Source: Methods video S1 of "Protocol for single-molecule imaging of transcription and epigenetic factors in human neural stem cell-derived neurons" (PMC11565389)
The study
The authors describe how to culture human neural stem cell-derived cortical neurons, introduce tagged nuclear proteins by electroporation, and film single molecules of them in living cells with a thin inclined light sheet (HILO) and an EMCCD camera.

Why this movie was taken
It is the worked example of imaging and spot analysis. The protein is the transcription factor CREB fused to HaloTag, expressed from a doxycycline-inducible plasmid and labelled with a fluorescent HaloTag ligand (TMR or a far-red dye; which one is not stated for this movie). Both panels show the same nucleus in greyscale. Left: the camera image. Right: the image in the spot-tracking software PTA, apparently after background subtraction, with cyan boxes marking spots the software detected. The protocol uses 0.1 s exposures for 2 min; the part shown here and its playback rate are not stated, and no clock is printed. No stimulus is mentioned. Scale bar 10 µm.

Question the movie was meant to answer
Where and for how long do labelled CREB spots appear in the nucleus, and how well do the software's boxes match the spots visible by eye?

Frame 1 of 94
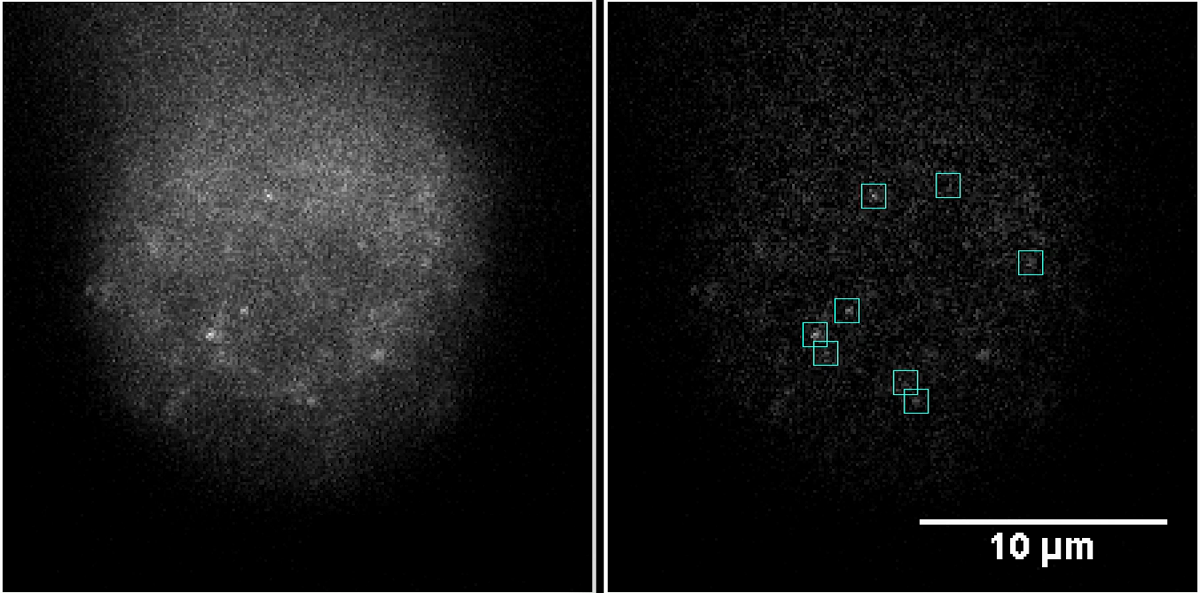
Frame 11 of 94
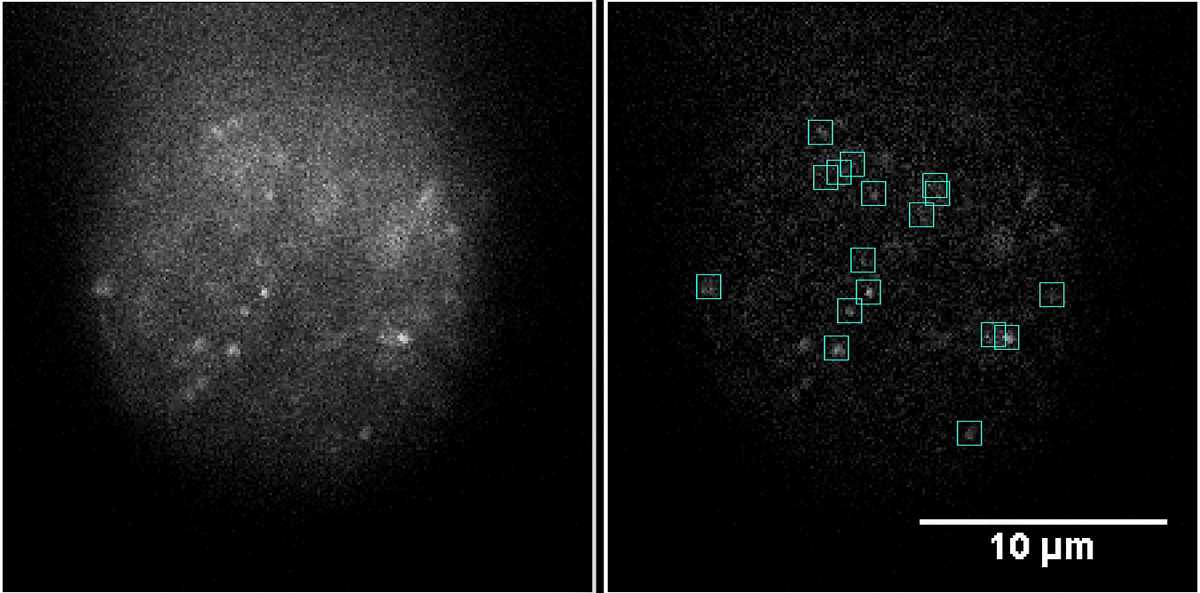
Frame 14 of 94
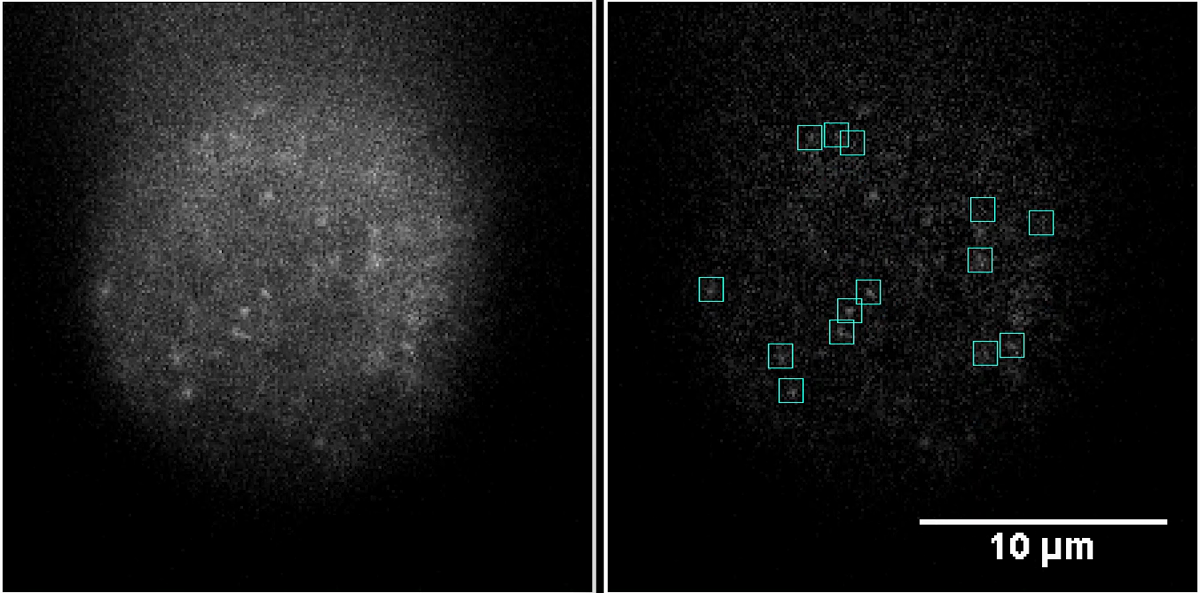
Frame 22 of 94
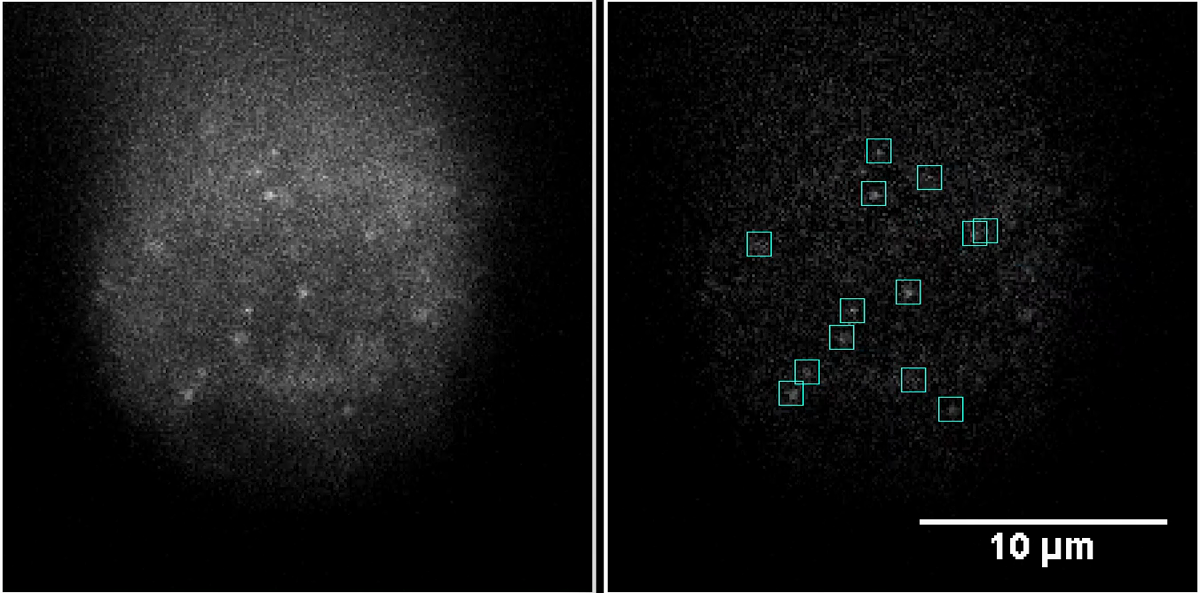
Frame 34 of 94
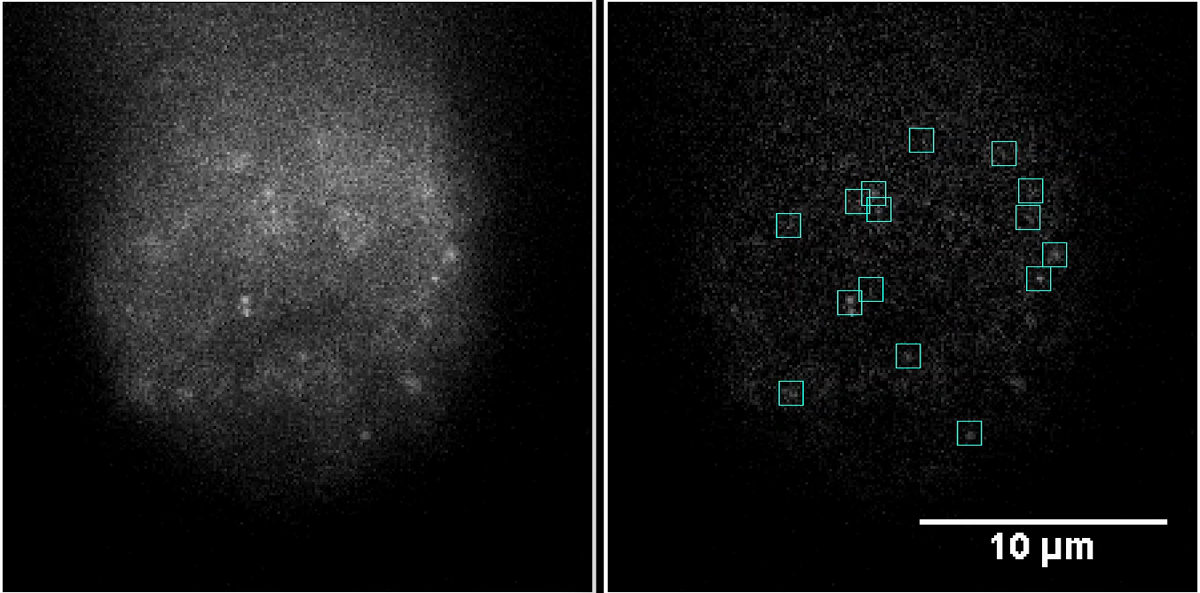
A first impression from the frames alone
The upper site is emptied for about 20 frames and then held again at nearly the same place. Seen in frames: CREB is held at 1–35, no steady spot shows at 36–55, and a spot about 0.15 µm away holds from 56 to 94. Established knowledge: CREB long stays at recurring places have been reported in other cells and proposed to be active CRE loci. Inference: a second CREB may have been captured at a preferred locus. A long dye dark state, or the site leaving and re-entering the light sheet, would look the same; other spots staying sharp argues against general defocus only.

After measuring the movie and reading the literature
A CREB site dims, then brightens again nearby
At one site in one nucleus, a bright spot of the gene regulator CREB was lost for 20 frames and a bright spot returned about 0.15 µm away, but a faint spot remained there on average, so the movie cannot show that a second molecule was captured.

What this movie cannot do comes first: with one event in one nucleus, no fixed cells, no mutant and no second colour, it cannot say whether a second CREB molecule arrived.

The claim is that a CREB-bound place in the upper nucleus is vacated for about 20 frames and then held again. The bright part is real. A spot is there in frames 1–35 and 56–94, detected in 73 of 74 frames. It is lost within one frame and returns within one frame. The offset is 0.14–0.16 µm, no larger than the spot's own wandering of 0.08–0.17 µm over a similar lag within either stay. Whole-nucleus drift does not explain it: the rough registration points the other way in x, so the true offset may be nearer 0.2 µm.

'Emptied' does not hold. Averaging frames 36–55 shows a sharp spot at the same place, about a quarter as bright, in four of four sub-blocks and in both panels. Under 1% of random nuclear positions match it. It is not a hot pixel, because the old position is dark in frames 86–94. It is not a video ghost, because other spots end at background. It is too weak to see in single frames.

The residual is not special to this site. Ten of 16 tracked stays leave some signal behind, though that count includes cut tracks, blurred structures and revisits; six fall to background. So it may reflect local binding traffic or the way a track end is defined, and I lowered the more novel reading accordingly.

Three accounts remain. Recapture at a recurrent site (40%) fits published CREB behaviour. A dim dye state of one molecule (35%) fits the equal brightness and abrupt switching; TMR on HaloTag switches reversibly, but the dye here is unnamed and only one bright frame in 74 is missed. Axial movement (13%) is disfavoured because the residual is no wider. These percentages are judgement. A second example at the lower site proved to be my own linking error, and the recurrence count without it is not significant.

Recapture would not be new. In 2015 the same group reported long CREB stays recurring at a few hot points per section, and the source paper repeats this in general terms without analysing this site. What is left is one faint residual of unknown cause. Fixed-cell traces of the same dye would be the first test: quarter-brightness interludes there would make it photophysics.

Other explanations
1. Same molecule in a dim dye state (about 35%). For: offset within the site's own wandering, equal brightness before and after, one-frame switches; TMR photoswitches reversibly with on-times under 1 s in live cells (PMC11301680; bacterial work). Against: only 1 missed frame in 74, a residual of about a quarter is not a full dark state, and the dye is not named. Untested.
2. Locus leaves and re-enters the sheet or focus (about 13%). For: dim rather than absent. Against: residual not wider (sigma 2.9 against 3.3), no ramp, and the lower long spot stays on through 36–55. No axial information exists, so not excluded.
3. Two unrelated bindings close together, over ordinary local background of brief visits (about 9%). For: residual signal follows 10 of 16 stays, so it may be a generic effect of crowded regions or of ending a track when it dims; re-starts within 0.24 µm are 1 against 0.33 expected after correction; drift-corrected offset may be nearer 0.2 µm. Against: residual is diffraction-sized and present in all four blocks.
4. Artefact: hot pixel, ghosting, repeated frames (about 3%). Tested, not supported.

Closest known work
Nearest: PMC4454023 (Sugo 2015, opened at passages). TMR-HaloTag-CREB stays over 1 s recur at 3.0 ± 0.6 hot points per section (22 cells), proposed as repeated binding at active CRE sites. Same: protein, tag, recurring long stays. Differs: 1.2 µm sub-areas over 120 s, against one re-stay about 0.15 µm away. Left as new: only the faint residual between two stays, in one event and unexplained.
PMC11565389 (source, opened): general statement only; the human- and mouse-neuron papers it cites did not appear in my searches and were not read.
PMC9090491 (opened at passages): SRF long-bound clusters in mouse neurons; different factor, far larger areas.
PMC4381973 (opened at passages): Sox2 enhancer clusters, simulated rebinding, blinking considered; different factor and cell.
PMC11301680 (opened at passages): TMR on HaloTag photoswitches, JFX650 does not; supports the dye rival.

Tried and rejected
Lower site (245, 310) as a second example: rejected; its signal is continuous through the break my linker made and ends at frames 62–64.
Recurrence within 0.4 µm (5 pairs against 0.79 expected, p = 0.0025): not used; inflated by linking breaks and blurred lower-left structures.
Recurrence within 0.24 µm (2 against 0.33, p = 0.04): falls to 1 against 0.33 after removing the linking break.
Residual as a mark of re-occupied sites: rejected; 10 of 16 stays show one.
Drift as the cause of the offset: not supported (the first drift attempt in a check failed with an error).
An x jump at frames 55–56 as proof of a new molecule: not robust; the two panels place the late-gap residual at 268.8 and 269.8.
Fig 7B as a clock: box patterns differ by eye.

